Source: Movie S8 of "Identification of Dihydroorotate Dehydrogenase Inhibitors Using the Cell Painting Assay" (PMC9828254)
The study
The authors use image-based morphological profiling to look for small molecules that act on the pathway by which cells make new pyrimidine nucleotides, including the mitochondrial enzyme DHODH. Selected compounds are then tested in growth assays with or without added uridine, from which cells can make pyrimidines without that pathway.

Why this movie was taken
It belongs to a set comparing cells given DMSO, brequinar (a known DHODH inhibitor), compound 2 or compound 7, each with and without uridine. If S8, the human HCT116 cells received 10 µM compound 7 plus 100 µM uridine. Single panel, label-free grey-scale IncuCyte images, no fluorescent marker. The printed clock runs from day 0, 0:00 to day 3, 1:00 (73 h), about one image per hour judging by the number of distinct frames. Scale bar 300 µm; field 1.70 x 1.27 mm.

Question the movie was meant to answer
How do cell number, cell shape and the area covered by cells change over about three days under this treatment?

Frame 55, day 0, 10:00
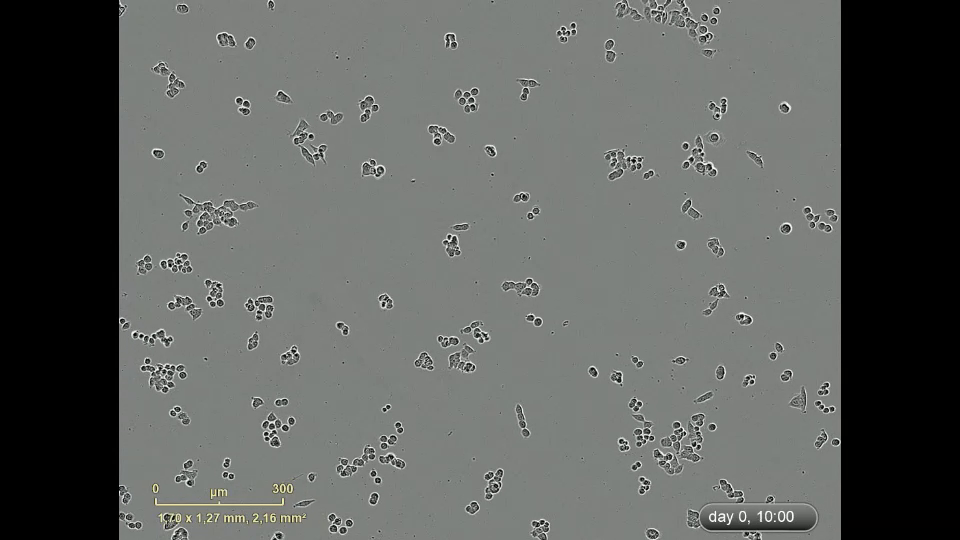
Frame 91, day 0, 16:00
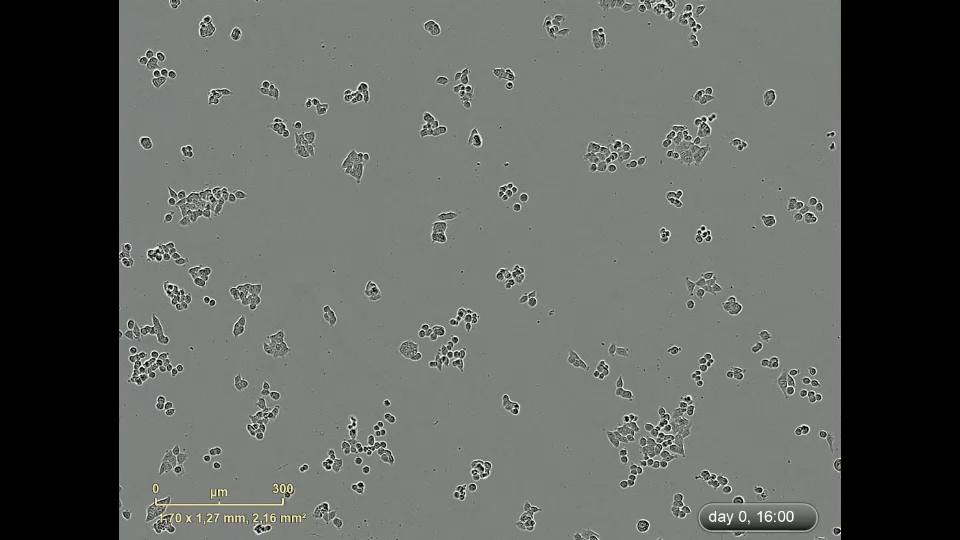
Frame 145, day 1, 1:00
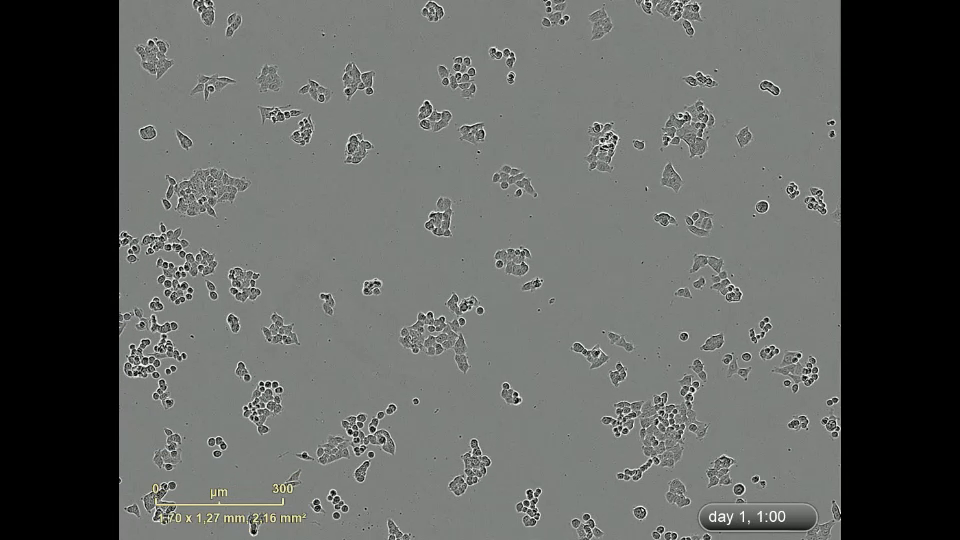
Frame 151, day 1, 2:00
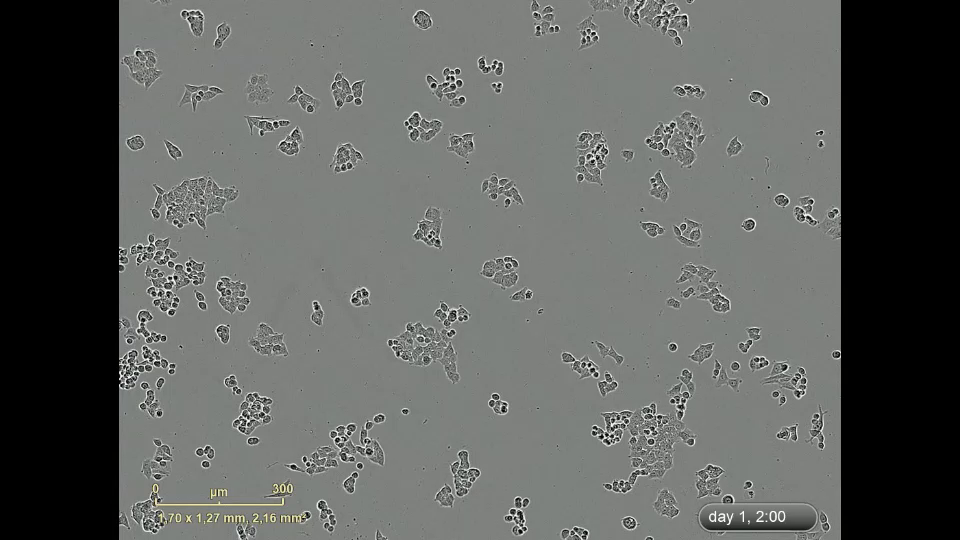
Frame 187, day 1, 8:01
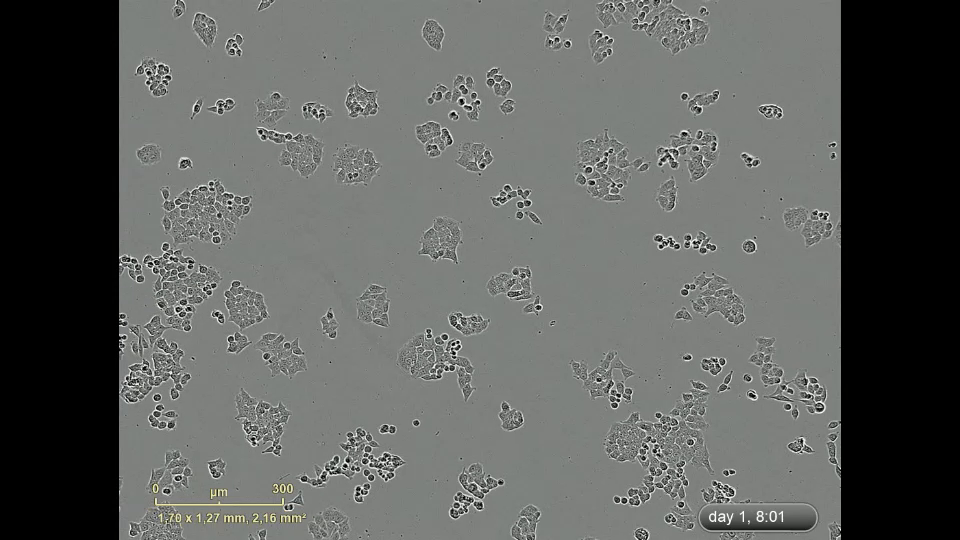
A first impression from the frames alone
A cell pinches into three lobes, becomes one sphere again, stays round for over a day and then spreads as a living giant. Seen: the body is single from about 2-3 h, lobed at 17-18 h and a sphere again by 19 h. It stays round until about 48 h, is a pointed patch by 52 h and a wide thin disc with a lobed centre and no internal borders by 61 h. Established: failed multipolar cytokinesis can leave one cell with several nuclei. Inference: the most unusual part is the roughly 30 h of detached-looking rounding after the failed division, followed by full reattachment. A prolonged mitotic arrest with slippage, or a viable interphase cell unable to rebuild adhesions, could each explain it.

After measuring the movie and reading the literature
Cell fails to split, later spreads huge
One isolated cancer cell body (1 of 1 followed, with none like it among 42 other long tracks reviewed) shows two lobes and later three, becomes a ball again each time, stays round and enlarges for about 29 hours, and then flattens into what looks like one very large living cell.

What cannot be tested comes first: there is no DNA, membrane or cell-cycle marker, images are an hour apart, and this is one body in one movie. The mechanism is therefore inferred.

The shape sequence is real, and starts earlier than the first reader saw. The file holds 73 distinct images, through which I followed the body against a jumping stage. In image 0 it is two touching lobes; one or two hours later it is one sphere, at the same offset from two dust particles. It stays round for some ten hours, turns angular, and shows three lobes at image 16. At image 17 it has two lobes, and by image 18 it is a sphere again. It remains round for about 29 hours, sends out corners at image 48, and by images 56-60 is a thin disc with a lobed centre and no resolved internal border. A dark particle near its edge marks it from about image 28 to 69.

During the long round phase its radius at the halo peak rises from 15.7 to 19.4 µm. A fit gives twofold volume growth, but size is nearly flat from image 30 to 41, and the final rise may be flattening; the earlier stretch supports only about 1.4-fold. It later spreads to about 4,600 µm², so it is alive.

The simplest account, at about 65%, is failed cytokinesis: a three-way division, as expected of a cell with doubled poles, that regressed into a multinucleate giant. The serious rival is sisters packed together. That is common here, and in one other movie a smooth, seemingly single body gave four lobes and a colony. Against it, this body did not lobe again for about 42 hours and spread from one centre as one sheet. The earlier furrow-like lobing makes a prolonged mitotic arrest less likely, though flat size alone would not exclude it.

The complete sequence appears in 0 of 36 long tracks reviewed in five other movies and 0 of 6 others here; the tracker breaks on contact, so this is no rate. No drug can be blamed, because the file's treatment is uncertain.

The paper measures confluence and uridine rescue; I found nothing on this in the text passages, Figure 3, S6 or S7. Figure S5 was not opened as an image. The parts are known elsewhere: regression, multipolar mitosis and re-merging (PMC4891019), and reattachment after unfinished divisions in suspension (PMC3741384). Only the long smooth rounding before spreading is left as new, in one cell. H2B and membrane markers at five-minute intervals would settle it.

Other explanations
1. Two to four adherent sister cells packed into one ball, about 25%. For: compaction is common here, and in other4 such a body looked single for about 10 h, then showed four lobes and became a colony. Against: no boundary and no division seen from image 18 to 60, while neighbouring colonies expand, and it spreads as one disc with one lamella. Not excluded: borders in flat colonies are faint at 2.4 µm/px.
2. Fusion of complete sisters at image 0-1 or of daughters at 16-18: same end state as failed cytokinesis and not separable at 1 h; included in the 65%.
3. Mitotic arrest with slippage during images 18-48, about 4%. For: round and dark; the near-flat size at images 30-41 does not argue against it. Against: it follows furrow-like lobing, and the interior becomes structured.
4. Cell-in-cell, about 4%. For: internal crescent at images 1-7. Against: the crescent fades; a bleb or focus effect would look alike.
5. Replacement, drift or splice, under 2%: every distinct image was inspected with dust as reference.
6. Dying cell: rejected, because it later spreads and stays in the layer.

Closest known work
Nearest opened: PMC4891019 (passages): live imaging of chrysotile-treated RPE-1 and LC-HK2 cells; cytokinesis regresses, the multinucleate cells enter multipolar mitosis, divide into 2-4 and often fuse again. Same: regression, multipolar division, re-merging. Differs: asbestos trigger, other lines, and no ~29 h round phase before spreading in the passages read.
PMC3741384 (opened, passages): GD25 cells in suspension cycle repeatedly without completing cytokinesis, become bi- or multilobular, and on reattachment mostly complete cytokinesis while some become binucleate. Same: round, unattached cells with unfinished division, then reattaching. Differs: imposed suspension, persistent lobes rather than a sphere.
PMC6721694 (opened, passages): heat-stressed MGC-803 and MCF-7; polyploid cells from cytokinesis failure or fusion favour multipolar division; spontaneous pair fusion about 0.2-0.4%.
Seen only as listings, not opened: PMC9957731, PMC3208627, PMC8881269 (tetraploid HCT116), PMC5349991, PMC13672370.
What is left as new: only the long, smooth round interval on an adhesive surface before spreading, in one cell.

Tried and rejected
First drift correction misplaced the crop at images 6 and 25-29; replaced by clipped cross-correlation plus nearest blob. Threshold segmentation became unreliable after about image 50 and merged with the monolayer from image 59; those areas were dropped and a sector edge measure used up to image 56. Automated roundness tracks mostly caught small colonies, so the counts of tracks of at least 15 h (main 13; others 11, 9, 10, 5, 1) were not used as rates. Assigning the treatment by file order or by Figures S6/S7 failed. A clean twofold growth claim was dropped after images 18-41 gave only about 1.4-fold.

